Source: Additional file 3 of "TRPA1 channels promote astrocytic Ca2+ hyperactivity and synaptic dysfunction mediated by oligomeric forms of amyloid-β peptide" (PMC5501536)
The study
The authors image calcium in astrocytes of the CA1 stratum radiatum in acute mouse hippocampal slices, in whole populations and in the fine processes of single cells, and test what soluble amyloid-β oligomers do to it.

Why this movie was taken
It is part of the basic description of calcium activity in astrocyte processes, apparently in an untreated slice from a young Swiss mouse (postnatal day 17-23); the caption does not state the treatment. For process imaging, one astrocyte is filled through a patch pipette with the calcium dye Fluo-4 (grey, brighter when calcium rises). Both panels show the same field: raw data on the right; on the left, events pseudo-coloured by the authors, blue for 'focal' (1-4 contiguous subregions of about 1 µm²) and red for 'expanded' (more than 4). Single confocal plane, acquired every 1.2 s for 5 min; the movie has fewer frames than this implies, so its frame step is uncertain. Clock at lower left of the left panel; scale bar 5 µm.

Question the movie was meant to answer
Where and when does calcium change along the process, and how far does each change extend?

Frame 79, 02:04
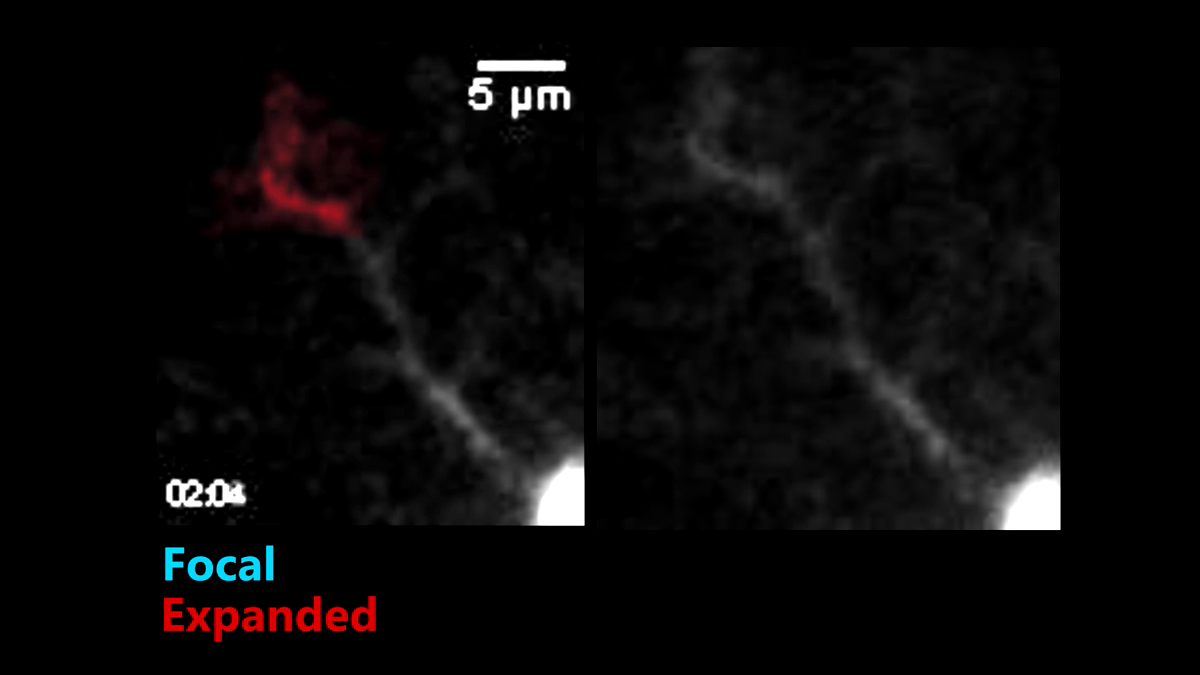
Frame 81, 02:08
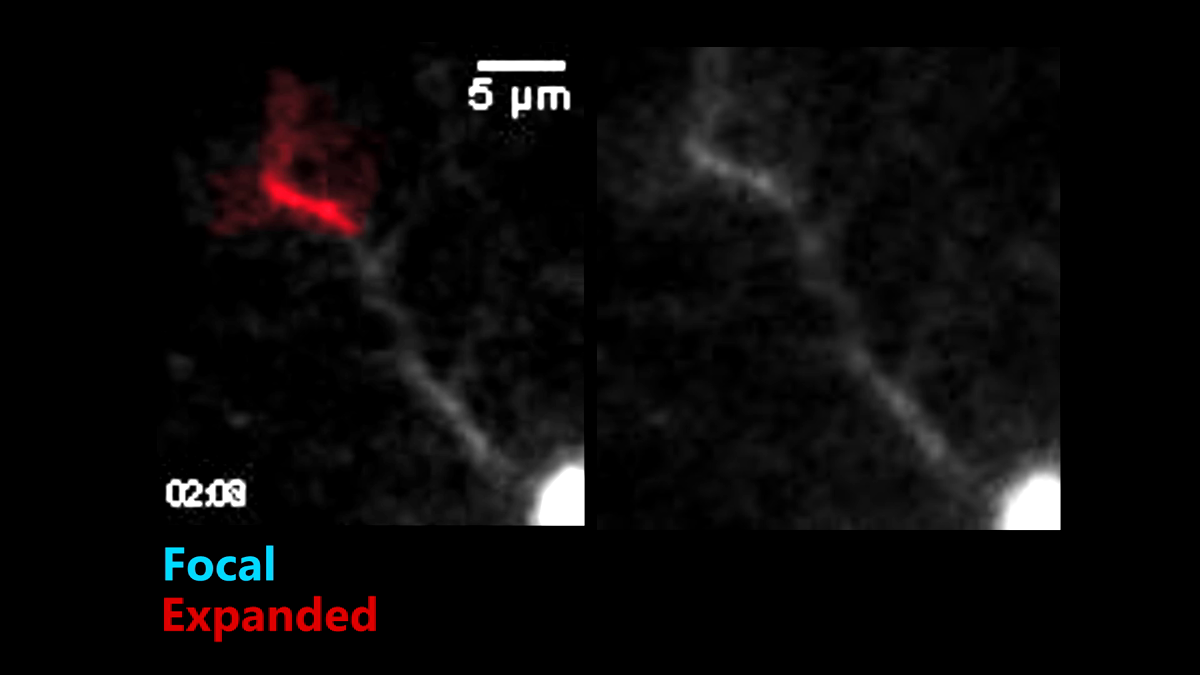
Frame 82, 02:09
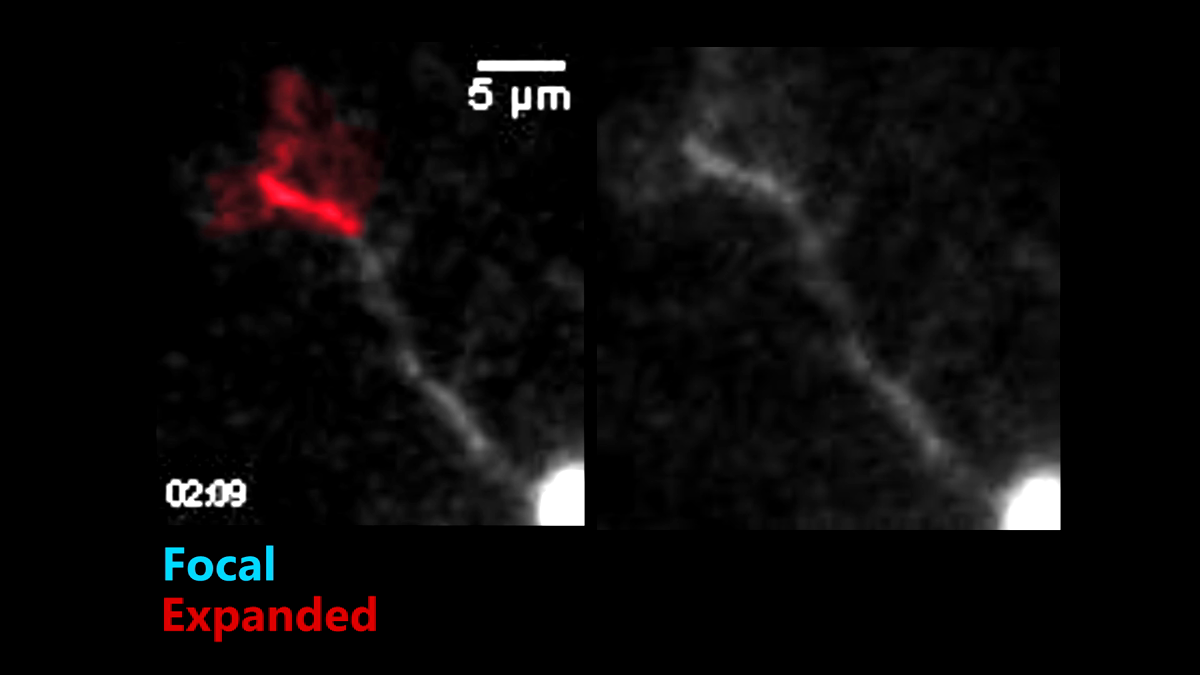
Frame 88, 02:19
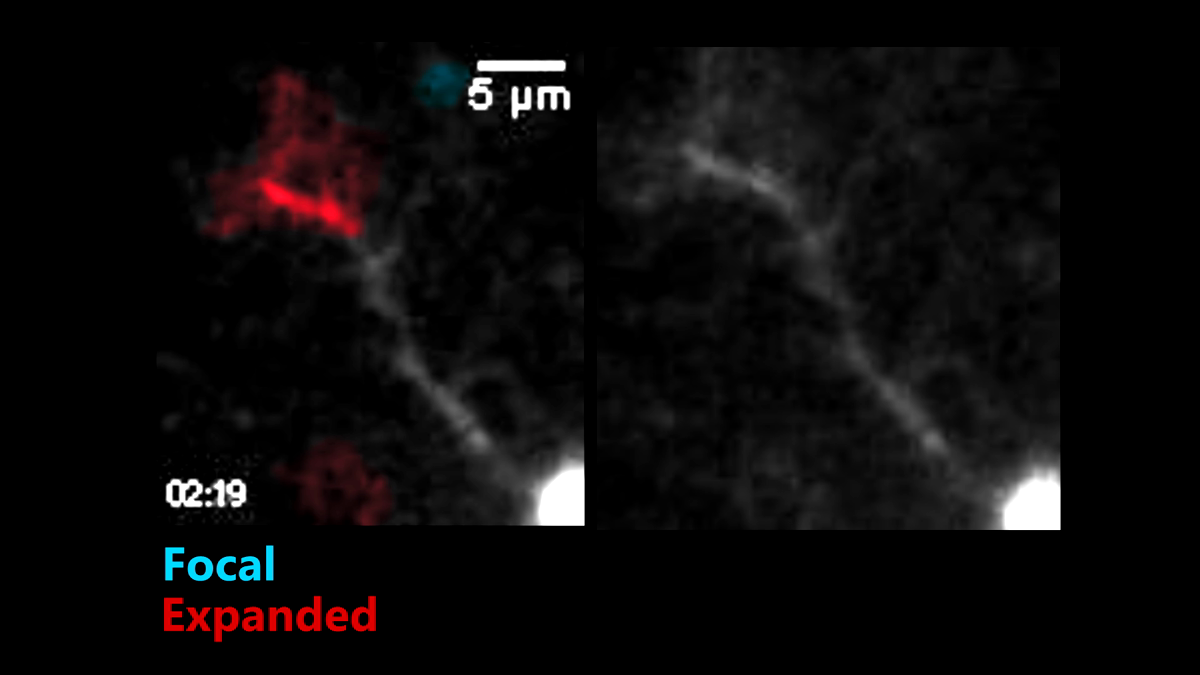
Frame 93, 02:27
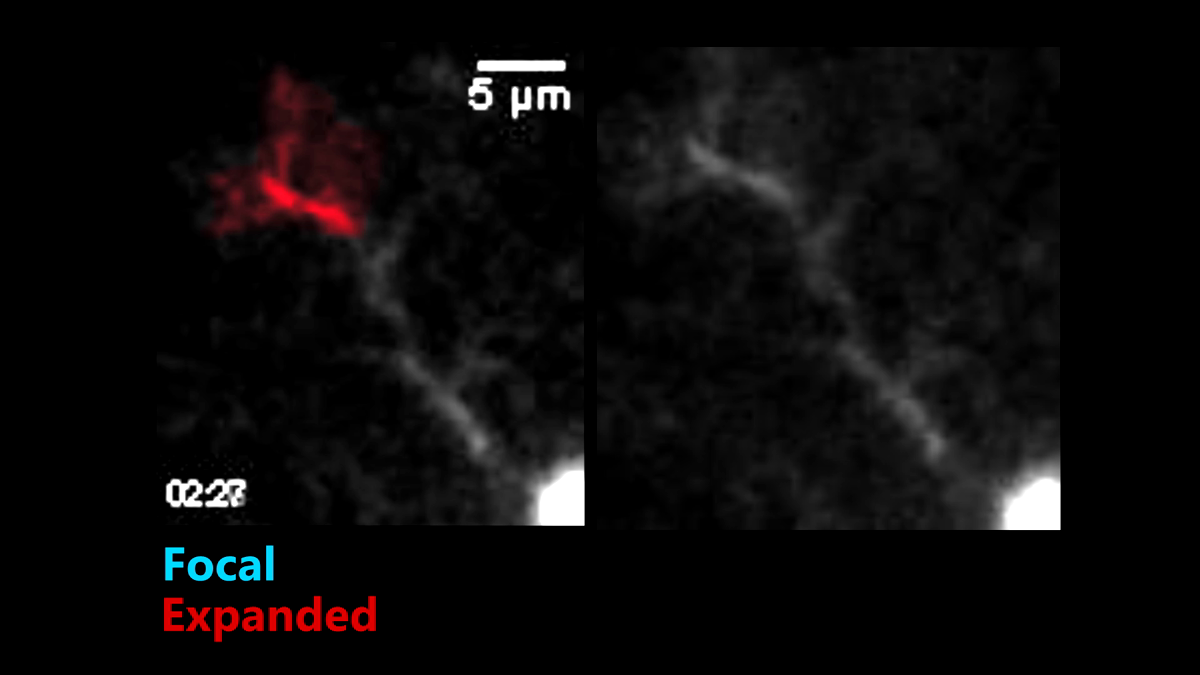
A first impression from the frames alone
All four expanded marks start within one window of about 50 s. The astrocyte makes only focal rises for two minutes. Then all four expanded marks begin between 02:04 and about 02:54: the limb, the neuropil site twice, and the field edge. Counting all marks in my notes gives about 10 in those 53 s, about 11 in the preceding 124 s and about 10 in the following 121 s, so the marked rate roughly doubles. No marked path joins the sites, and the limb's raw rise dies out along the shaft. A shared outside drive (a synaptic burst, neuromodulator or spillover), or a cell-wide change such as a slow IP3 increase, could lift many territories at once without a wave. Independent triggers with chance clustering remain possible with so few events.

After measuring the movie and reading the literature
Large astrocyte calcium events cluster, perhaps by chance
In one filmed astrocyte, all four calcium rises coloured as 'large' start within about 50 seconds, but they come from only three places at staggered times, and one short recording cannot separate a shared cause from chance.

What cannot be tested comes first: only one field of one astrocyte is available, and the paper's other movie is a fixed-tissue rotation. Neither repetition nor any cause can be examined.

The astrocyte shows scattered calcium rises, coloured by the authors by size. The first reader saw that every 'expanded' (red) rise starts within one window of about 50 s while the marked rate doubles, and offered a shared drive, with chance as the alternative.

The marks are as described: 4 of 4 red marks lie in f79-111, but at 3 sites, namely the distal limb (f79), a neuropil site twice (f88, f94) and the left edge (f110). They are visible in the raw panel. Focus, drift and repeated frames do not explain them, and the step at limb onset fades to nothing by about 12 um, so the whole image did not brighten.

The rate doubling is not unusual. The busiest window of 31 randomly timed marks holds 10 or more in 57% of shuffles; only 6 of 27 blue marks fall inside. Four independent red starts would fall this close 1.6% of the time, three sites 7%. The size labels also help the pattern: of 6 larger raw events found without using colour, 4 start inside and 2 outside, and the limb's second brightening (f118-130) is not red.

The colour-blind tests disagree. Against clustering: no scan is significant in 28 settings without the limb, and 2 of 16 with it. For clustering: fixed-window tests are significant in 12 of 16 settings with the limb, though the limb defines that window; volume-weighted tests in 11 of 28 without it; sector tests nearly throughout, though they count some events twice. All 6 zones outside the limb are slightly lifted, at ranks 3 to 32 of 90 windows.

Best reading (inferred, about 60%): one large spontaneous limb event, partly reaching the fork, with small independent sites active while it decayed. A slow shared change remains possible (about 15%). An action-potential burst is least favoured: TTX left both event types unchanged in the paper, but that tests rate and not timing. I classify the excess as not established beyond chance, rather than disproved.

The paper overlays the same three regions in Fig. 1h, collapsed over time, and calls focal events random in location; no analysis of when expanded events occur was found in its text or in Figs 1-4 and 6 and Additional files 2, 4 and 5. The nearest opened work, PMC11089000, studies coordination within astrocytes in awake mice with far larger cohorts.

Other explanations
(1) Limb event reaching its neighbours, so that fork and perhaps other limb are not independent. For: the fork trace steps up with the limb, and the onset map continues past the fork. Against, as the whole cause: no step beyond 12 um; neuropil and edge start 9 and 31 frames later. About 15%.
(2) Shared slow cell-wide change (IP3, store priming) or neuromodulator/spillover. For: lift positive in 6 of 6 zones, including far top, other limb and proximal shaft, and the favourable fixed-window tests. Against: zone ranks 3-32 of 90 are unexceptional to suggestive, lower left shows almost none (0.12), starts spread over 49 s, nearly all event scans fail. About 15%.
(3) Action-potential-driven burst. Against: TTX left proportion and frequency unchanged in the paper; timing was not tested. About 3%.
(4) Focus, gain, drift, repeated frames, or changing sensitivity as the background darkens (10.8 to 4.8). Against: checks in checks. For: significance varies with the noise model used. About 7%.

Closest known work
Nearest opened: PMC11089000 (passages): hippocampal astrocytes in awake mice; signals described as mostly uncoordinated across compartments, with conditional centripetal integration and global events tied to arousal. Same: coordination within one astrocyte. Differs: in vivo, large cohorts, spread to soma. Left as new here, if it were real: clustering in time of separate larger events in a slice astrocyte without a visible path between them.
PMC11649242 (opened, passages): sensory-evoked domain events become whole-cell surges when more than about 23% of the arbor is active, needing IP3R2; cites work finding domain transients independent. Differs: evoked, in vivo cortex.
PMC4632942 (opened, passages): mostly spontaneous V1 domains, spatial hotspots tested by shuffling; TTX reduced domain size. Differs: spatial, not temporal, clustering; its TTX result differs from the source paper's.
PMC5501536 (source, opened, passages): same field and classes; no temporal test found.
PMC7721441, PMC3432517 (not opened; abstracts): activity-independent fly microdomain transients; avalanche-like calcium scaling. Leads only. Di Castro 2011 and Bindocci 2017 were not found in the open search.

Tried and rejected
Field-wide brightness jump: my first background trace stepped up at limb onset; the radial profile shows this is mostly limb-adjacent. Sector-shift test: strongly significant but counts straddling events more than once, so replaced by merged-event tests. My earlier statement that the proximal shaft shows no matching rise was too strong: it is slightly lifted (rank 19 of 90), within a longer upward drift. Marked-window check of two early blue marks (f9-20, f35-39) failed (ranks 154 of 177 and 114 of 184) because the limb event or shaft drift dominates those ROIs; those two marks are not verified in the raw panel. Soma trace unusable (saturated). Panels differ in scale (1.13x); marks were mapped by registration (r = 0.93).

